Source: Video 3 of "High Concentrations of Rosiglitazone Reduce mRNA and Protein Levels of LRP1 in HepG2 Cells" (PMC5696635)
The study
The authors treat human hepatocellular carcinoma HepG2 cells with rosiglitazone (RGZ), a PPARγ agonist, and examine the levels, location and turnover of LRP1, an endocytic receptor.

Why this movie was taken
It appears to be one of the live time-lapse recordings of cells transiently transfected with Mini-LRP-IV-EGFP, a fluorescent LRP1 construct. Cells received vehicle or 30 µM RGZ for 22 h before imaging. The file has no informative caption or visible label; file order might suggest vehicle, but the treatment is unsure. Green should be the EGFP construct, in transfected cells only; red should be deep red lysotracker, which marks acidic compartments including lysosomes. Blue is probably a nuclear dye (not stated for live imaging); grey appears to be transmitted light. Single panel, single confocal plane, 28 frames. Methods give one image every 3 min for 2 h; the results text says 1 h. No clock or scale bar is visible.

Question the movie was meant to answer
How do the intensity and position of the green LRP1 construct, relative to the lysotracker signal, behave over time?

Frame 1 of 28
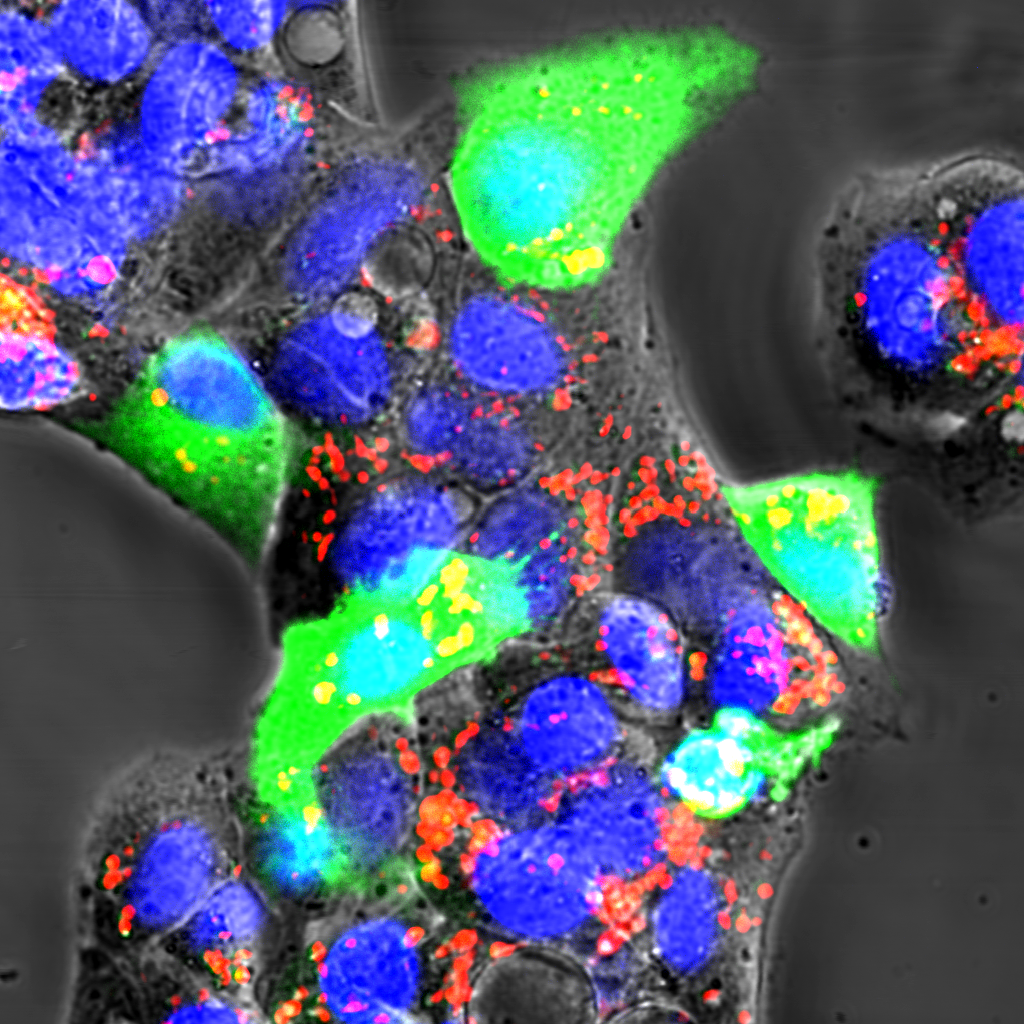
These HepG2 hepatoma cells grow as a crowded epithelial island, and a few of them carry a truncated LRP1 fused to EGFP. In hepatocytes, LRP1 is made in the ER, matures through the Golgi and cycles between plasma membrane and endosomes. It takes up ligands such as lipoprotein remnants, releases them as endosomes acidify, and mostly recycles, with a fraction degraded in lysosomes. The recording asks whether the construct's level or its association with acidic, lysotracker-positive compartments shifts over time, after 22 h of vehicle or rosiglitazone (which one is unsure).

At the start, about five cells express the construct strongly, while untransfected neighbours serve as internal controls for lysosome behaviour. EGFP fills the expressing cells instead of outlining membrane or vesicles. In the wedge-shaped cell, the only one far from saturation, the nucleus holds about half the EGFP signal of the cytoplasm around it, which favours cytoplasmic, probably ER-held construct; in the brighter cells the nuclear overlap could also be signal from above or below the nucleus or freed EGFP-bearing fragments. Acidic organelles cluster beside nuclei in both populations, so they retain their proton gradients. They cover only about 4–14% of the EGFP-filled area, so most of the construct-filled area lies outside them, and their overlap is weak evidence for receptor inside lysosomes, because diffuse EGFP would coincide with any organelle there. One small, rounded expressing cell, intensely labelled in every channel, is probably stressed or dying; the others remain spread and attached.

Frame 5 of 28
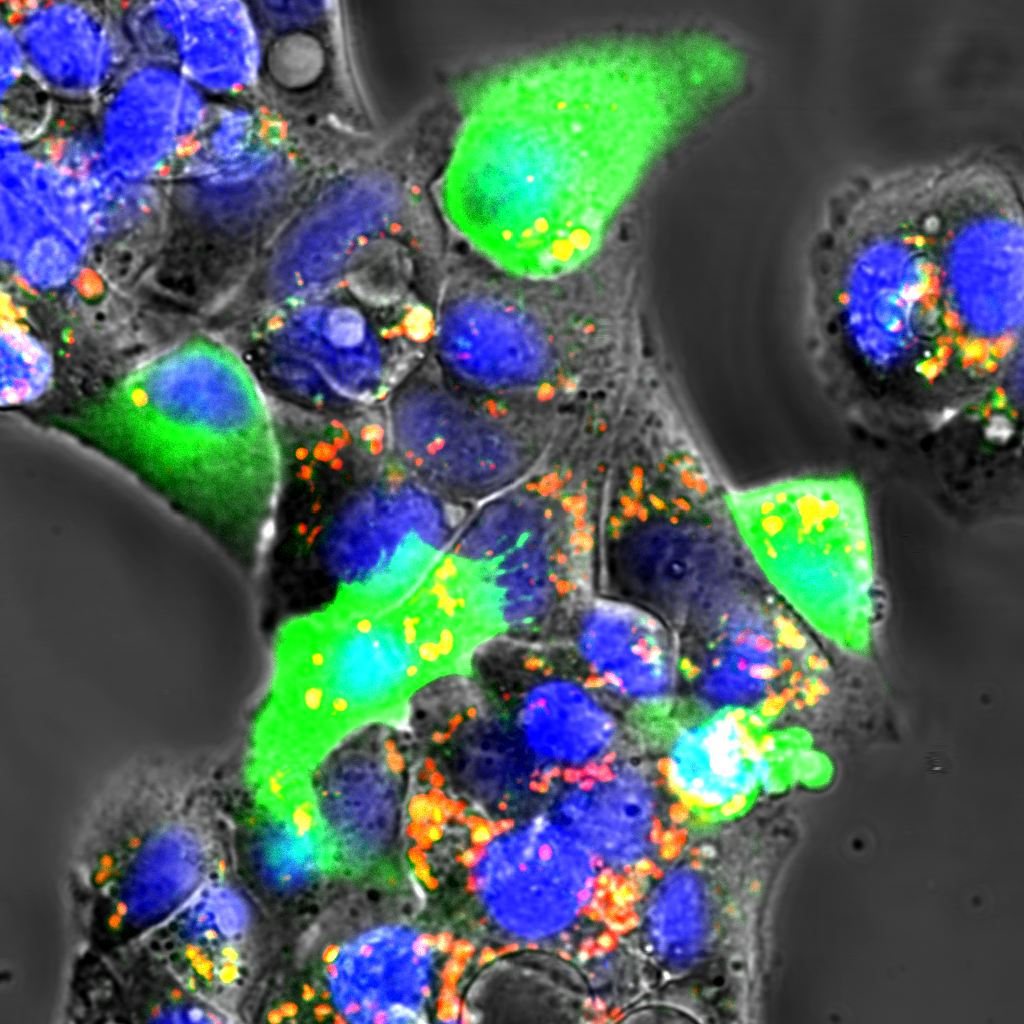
The dying cell is now blebbing. Its ragged extension becomes contorted projections, then rounded lobes filled with EGFP. Actomyosin contraction has probably pushed cytoplasm out where the membrane came off the cortex, as in apoptosis. On its opposite side a hazy EGFP patch appears in a single step at frame 4, over the adjoining cell, and starts to fade in the next; it is probably another bleb lying out of focus, though released EGFP is possible. The other expressing cells stay spread and bright.

Acidic organelles change throughout the island. Puncta that carried mainly lysotracker lose it and gain green-channel signal in the same places, including in neighbours with no visible construct. LRP1 trafficking cannot readily explain this, so it is not evidence of receptor reaching lysosomes. Light-altered dye is likeliest, as red-emitting dyes can convert to shorter-wavelength products under imaging light [PMC11543600]; steady lipofuscin-like autofluorescence would not by itself grow. Several lysotracker puncta in the wedge-shaped expressing cell disappear by the second frame, as nuclear signal also drops across the field, so a focus shift probably contributes.

That cell's nucleus, already darker in EGFP than its cytoplasm, falls to about a third of the cytoplasmic signal. This strengthens the case for cytoplasmic, probably ER-held construct, at least there.

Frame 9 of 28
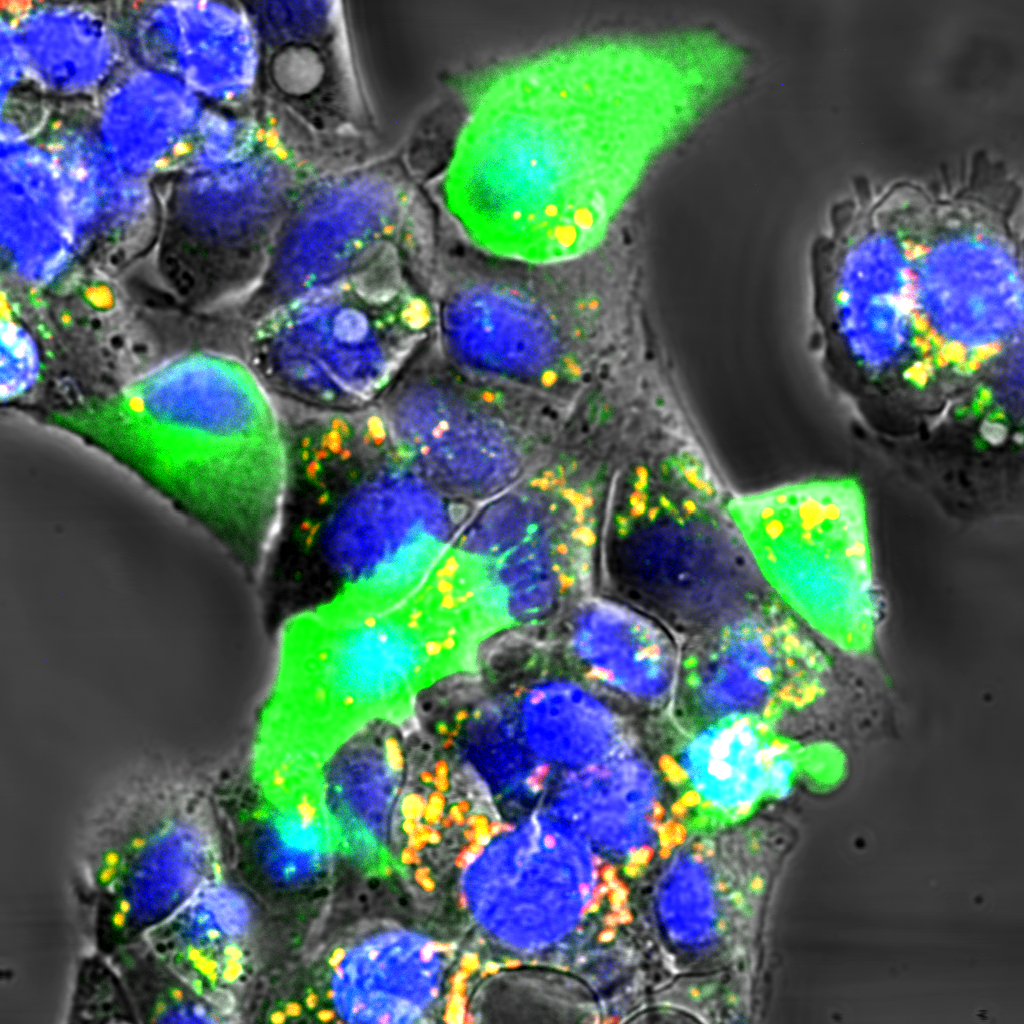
The binucleate cell at the field's edge, which has no construct, is pulling in its margin. Its smooth, broad lamella narrows and becomes ragged, with spikes that are probably retraction fibres still anchored to the substrate, and its two nuclei draw closer together. Local loss of adhesion or rising contractility could cause this, perhaps from light stress, though much of the change comes in the last step, so a focus shift may contribute. Untransfected cells in the upper part of the island also begin to part, opening a small gap between them.

The dying cell's lobes merge step by step into one round bleb that stays EGFP-filled, while the hazy EGFP patch on its other side fades to about a quarter. Its membrane has probably not ruptured, consistent with blebbing before lysis, although slow escape of EGFP through that side cannot be excluded.

Acidic organelles keep shifting gradually from lysotracker toward green-channel signal, in neighbours without construct too. This progressive, island-wide change supports dye loss with photoconversion over receptor delivery. The lysotracker cluster between the central nuclei nearly vanishes in the last step, as nuclei and focus shift.

Expressing cells stay bright, with no clear movement of construct into lysosomes, though near-saturated EGFP could hide modest changes.

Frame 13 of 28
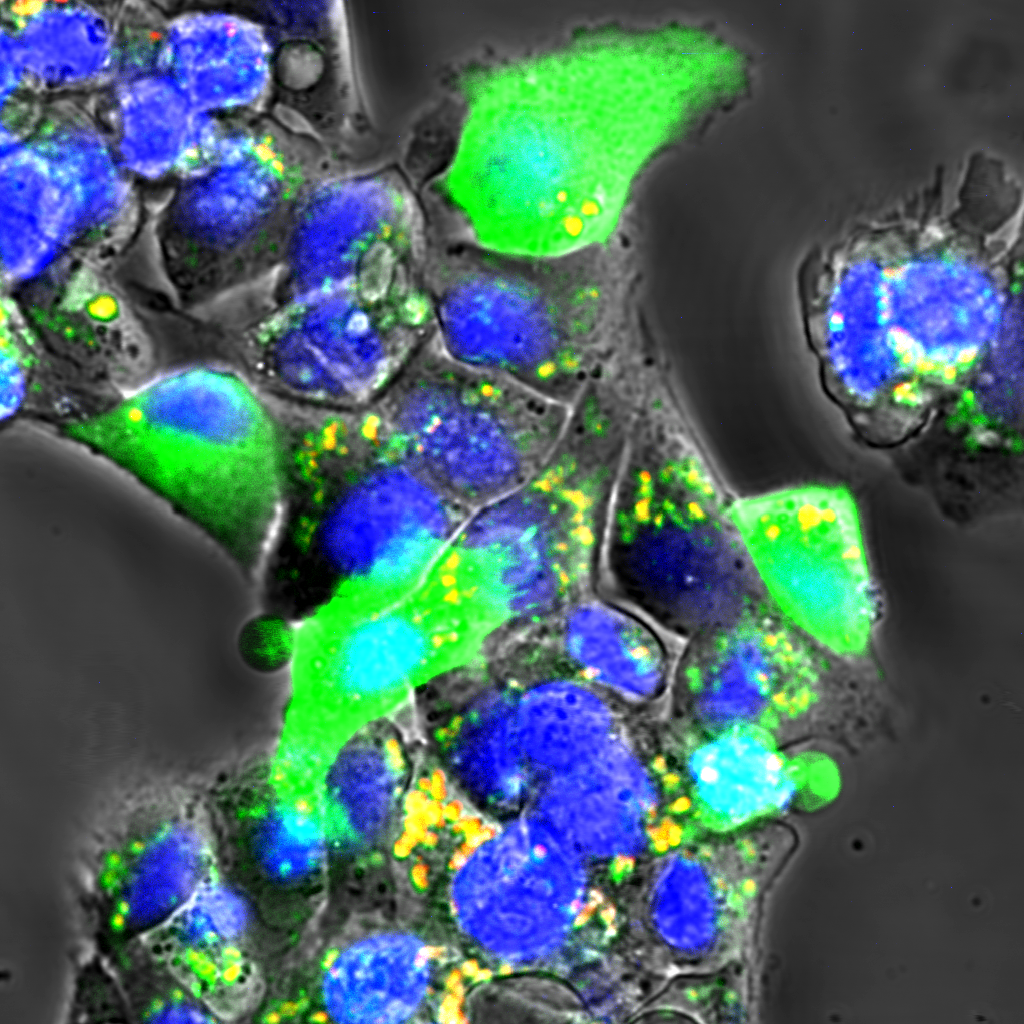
The large central expressing cell draws in its free edge and then blebs. The outer margin retreats over three successive steps from frame 10 to 13, and in the last of these a round bleb appears at its upper corner. Contractility has probably overcome adhesion first and cortex-membrane attachment afterwards, although one bleb does not establish death. EGFP is much dimmer in this bleb than in the cell body, as expected if ER-held construct enters poorly, though the bleb may also lie partly out of plane.

The binucleate cell keeps contracting: its spiky margin gives way to rounded lobes, and acidic organelles pack between its nuclei. This sustained course makes real retraction likelier than a focus shift. The gap among untransfected cells in the upper island widens too, so contraction is not confined to one cell. Stress in cells with and without construct fits phototoxicity or culture conditions, but does not exclude treatment.

The dying cell's bleb stays EGFP-filled while its bright organelle spots become less distinct, and the hazy EGFP patch on its other side is nearly gone. Acidic puncta continue shifting toward green-channel signal in untransfected neighbours too, so receptor delivery to lysosomes remains undemonstrated.

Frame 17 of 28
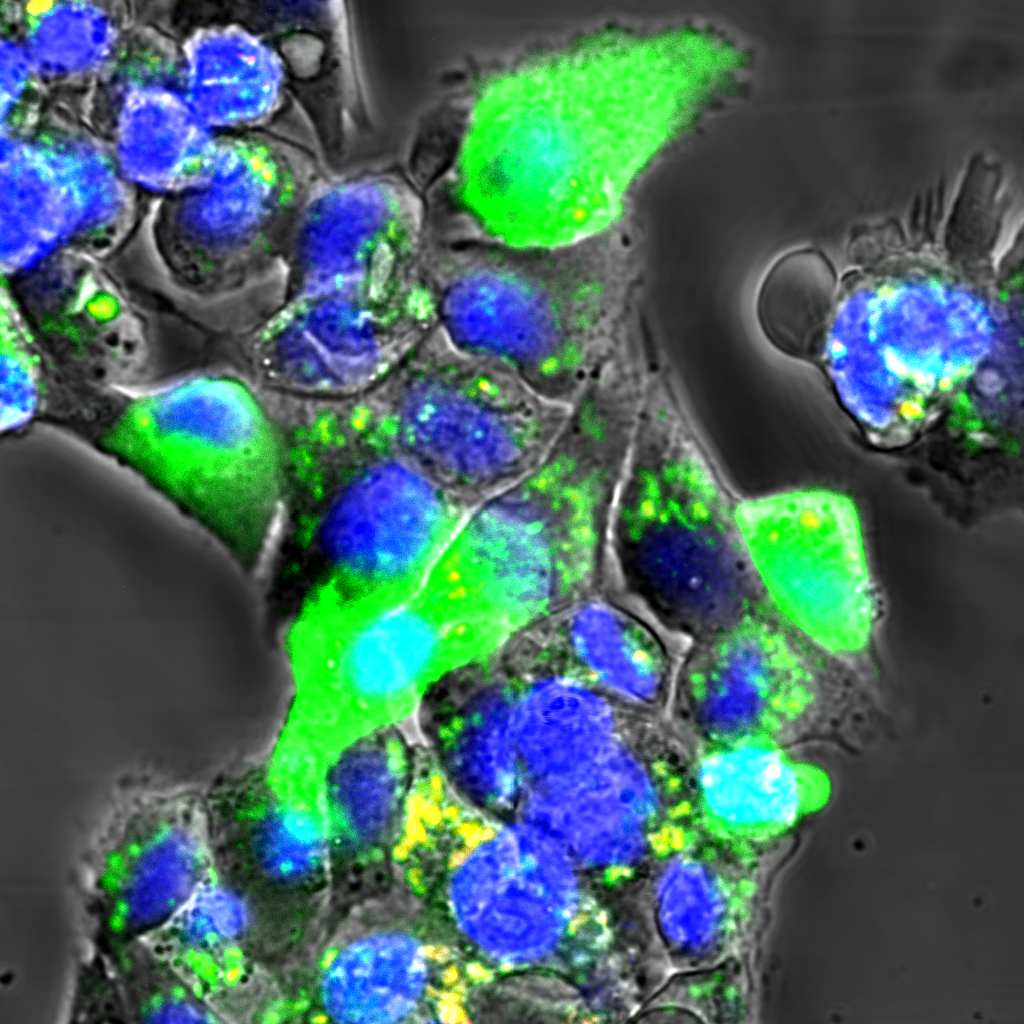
The central expressing cell takes its bleb back but does not respread. The dim bleb lasts about three steps, fills with brighter EGFP as it joins the body, and is gone as a sphere by frame 16, while the margin that had pulled in stays where it was. This suits bleb repair: cytosol enters first, then the cortex rebuilds and organelle-rich cytoplasm follows. At 3 min per step it would be slow, since blebs elsewhere typically retract over 1–2 min [PMC4632591]. The membrane failure was therefore local and reversible, but the loss of adhesion was not reversed. Its EGFP also covers more of the neighbouring nucleus, probably by spreading over or under that cell, though a focus shift could contribute.

The binucleate cell instead worsens. A large bleb without fluorescence appears in a single step and enlarges while the body rounds, its nuclei overlap and retraction fibres stand out. Pressure has probably driven organelle-free fluid through a weakened cortex. The wedge-shaped expressing cell also draws in, losing about a tenth of its area, and untransfected cells around the upper gap round up.

Lysotracker signal keeps declining, leaving mostly green-channel puncta even in untransfected cells. The upper expressing cell loses most of its lysotracker spots, and an EGFP-poor patch at the edge of its nucleus, present earlier and faint by frame 13, darkens again, so it may move in and out of the focal plane. Construct brightness otherwise holds, with no demonstrable transfer into lysosomes.

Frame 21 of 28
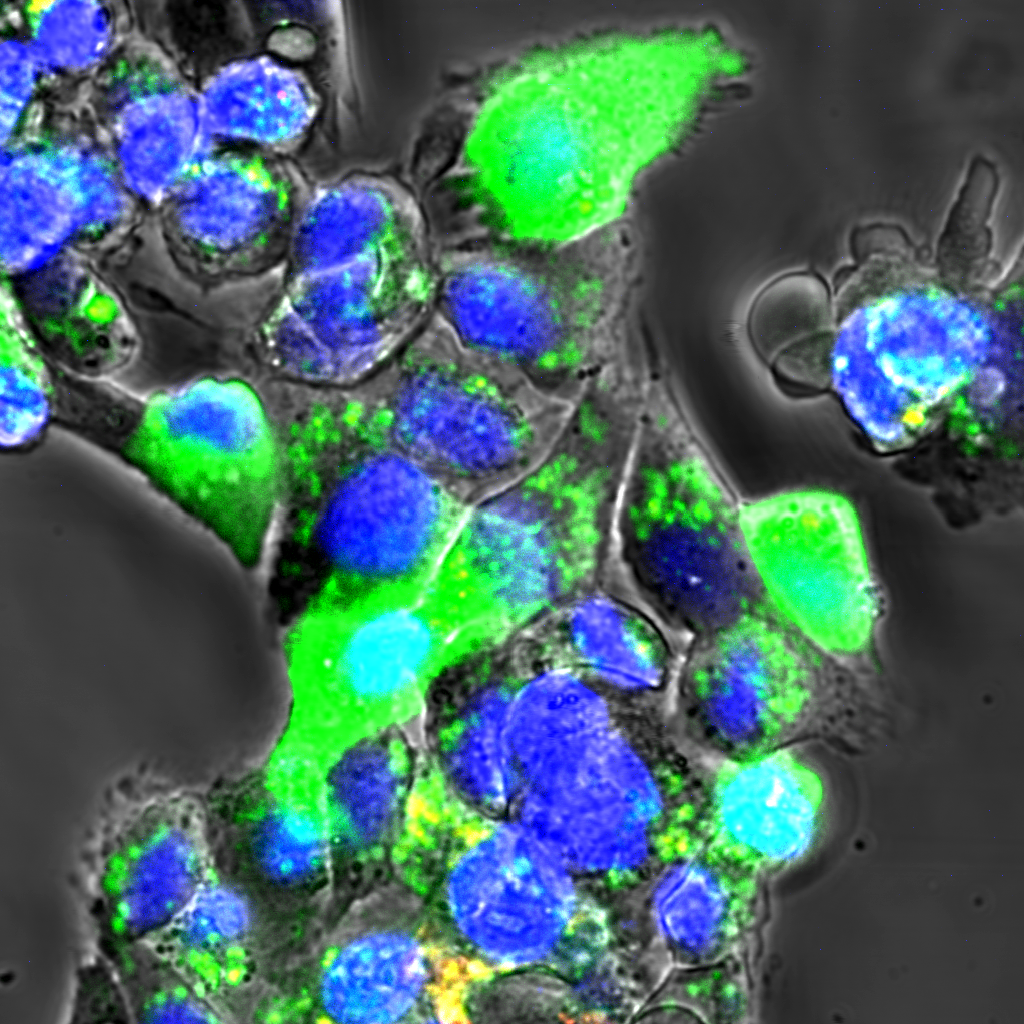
The dying expressing cell stops looking like a cell with one separate bleb. Its body and nuclear signal shift outward toward the bleb, which flattens into a cap still full of EGFP. From frame 19 a broad curved shadow surrounds that side, probably a clear, EGFP-poor bleb out of focus. Bleb and body probably share one continuous cytoplasm, and nothing here shows lysis. The binucleate cell continues to fail: its large organelle-free bleb persists and a second lobe forms at its base in the last two frames, suggesting its cortex is giving way at further sites.

The upper expressing cell's EGFP-poor patch breaks into small remnants. Its rear margin draws back, leaving spikes that are probably retraction fibres. The wedge-shaped expressing cell draws its side margin in further. The central cell changes little: its lower end keeps its EGFP brightness and its pulled-in margin.

Lysotracker keeps fading in most neighbours, yet a cluster at the island's lower edge gains it after a minimum around frames 11–15. Acidic organelles may have moved into the focal plane there as the cells changed shape, so dye loss is not the only influence. Receptor delivery to lysosomes remains unproven.

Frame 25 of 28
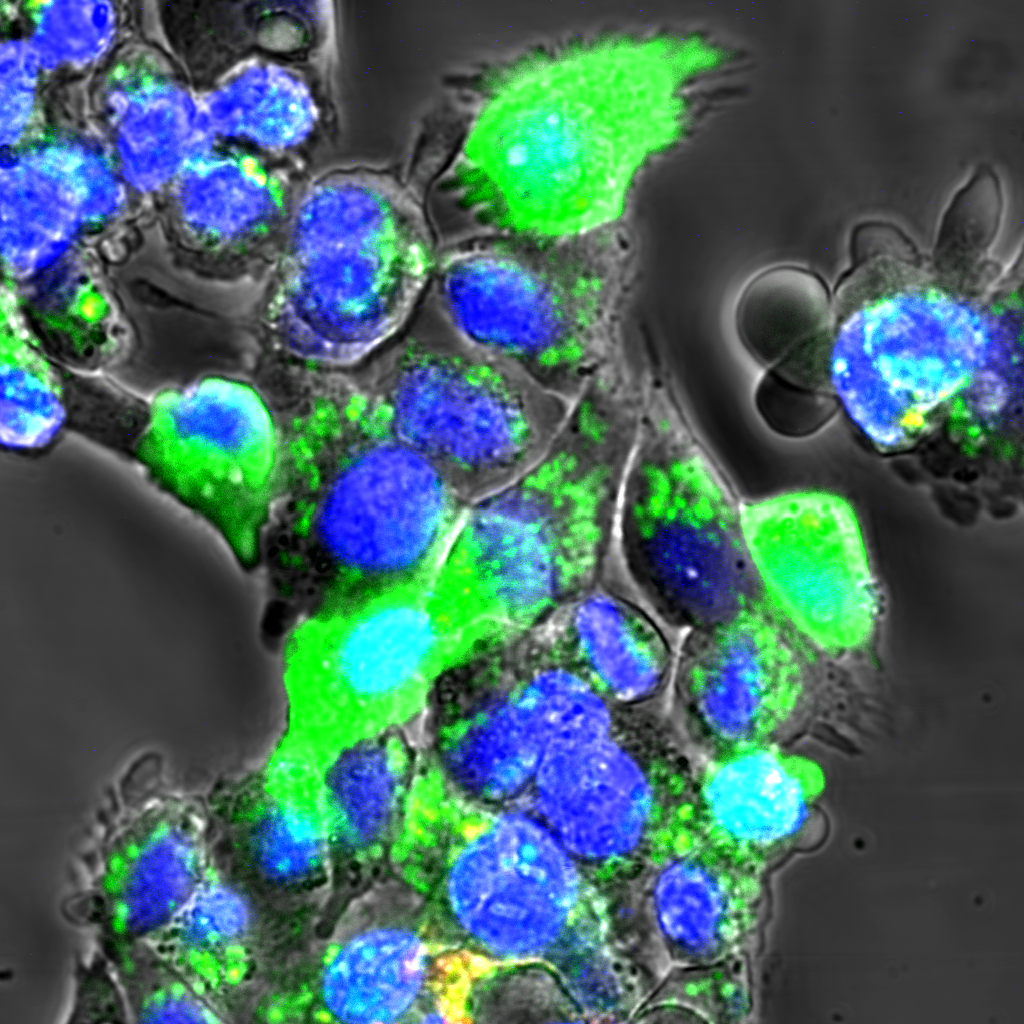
The crowded cells in the middle of the island shift suddenly. The taut boundary between two nuclei holds for two steps, then slackens; the large nuclear mass becomes shorter and lobed, and the neighbouring small cell's nucleus turns. This probably reflects released tension or compression, though nearby cells round in the same step, so a small focus shift may contribute. It does not show nuclear division.

Retraction and blebbing spread. The upper and wedge-shaped expressing cells narrow toward their tips, the upper one leaving longer fibres, while untransfected cells bleb at two free edges: one at the lower margin from frame 23, and one between the wedge-shaped and central cells, whose small EGFP-free blebs change from step to step. The binucleate cell's second lobe inflates beside the first. The dying cell's broad cap draws in to a small EGFP-filled knob, and an EGFP-poor bleb emerges beside it in the last step, from either that cell or the untransfected cell it adjoins.

Lysotracker is nearly gone elsewhere, but the lower-edge cluster keeps its regained signal, so that gain lasts through this interval. Construct stays bright without demonstrable transfer to lysosomes.

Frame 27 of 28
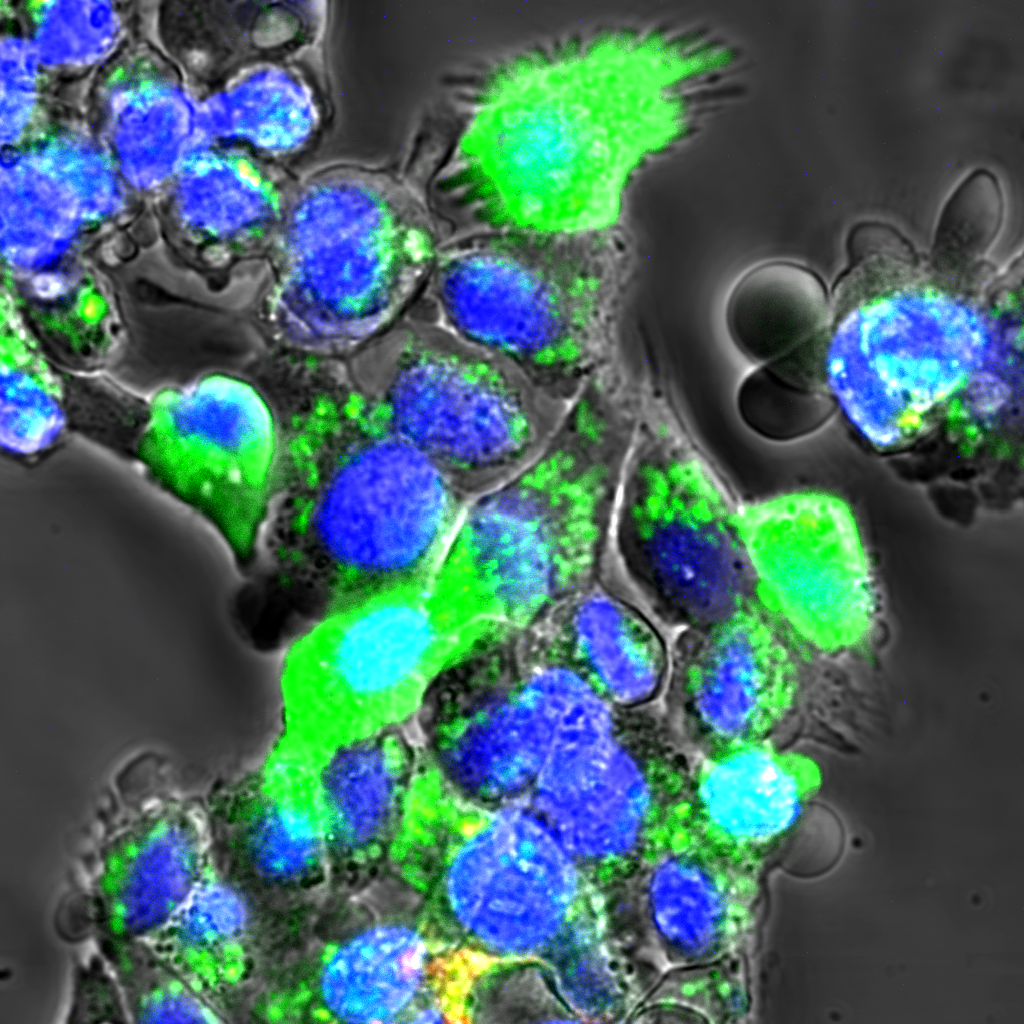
Blebbing now spreads to the island's inner free edges, and the blebs take in little construct. At the tip of the wedge-shaped expressing cell, a round, EGFP-free bleb appears in one step; by the next, a larger irregular mass fills the space between this tip and the central cell. That mass is continuous with the untransfected cell lying between them, which was already blebbing there, so it is probably that cell's own. In the upper gap another bleb inflates and then largely shrinks back within two frames, fitting local cortical failure followed by actomyosin repair. The cell at the lower free edge carries broader blebs, and the binucleate cell's lobes persist.

The clear bleb beside the dying cell swells steadily while the EGFP-filled knob holds its size. Its outline runs into the untransfected neighbour's free edge and it takes in no EGFP, so that neighbour is at least as plausible a source as the dying cell.

The upper expressing cell retracts slightly further between its fibres. The central nuclei keep their slackened arrangement, so that shift was lasting. Construct stays bright, with no visible transfer into lysotracker-positive organelles.

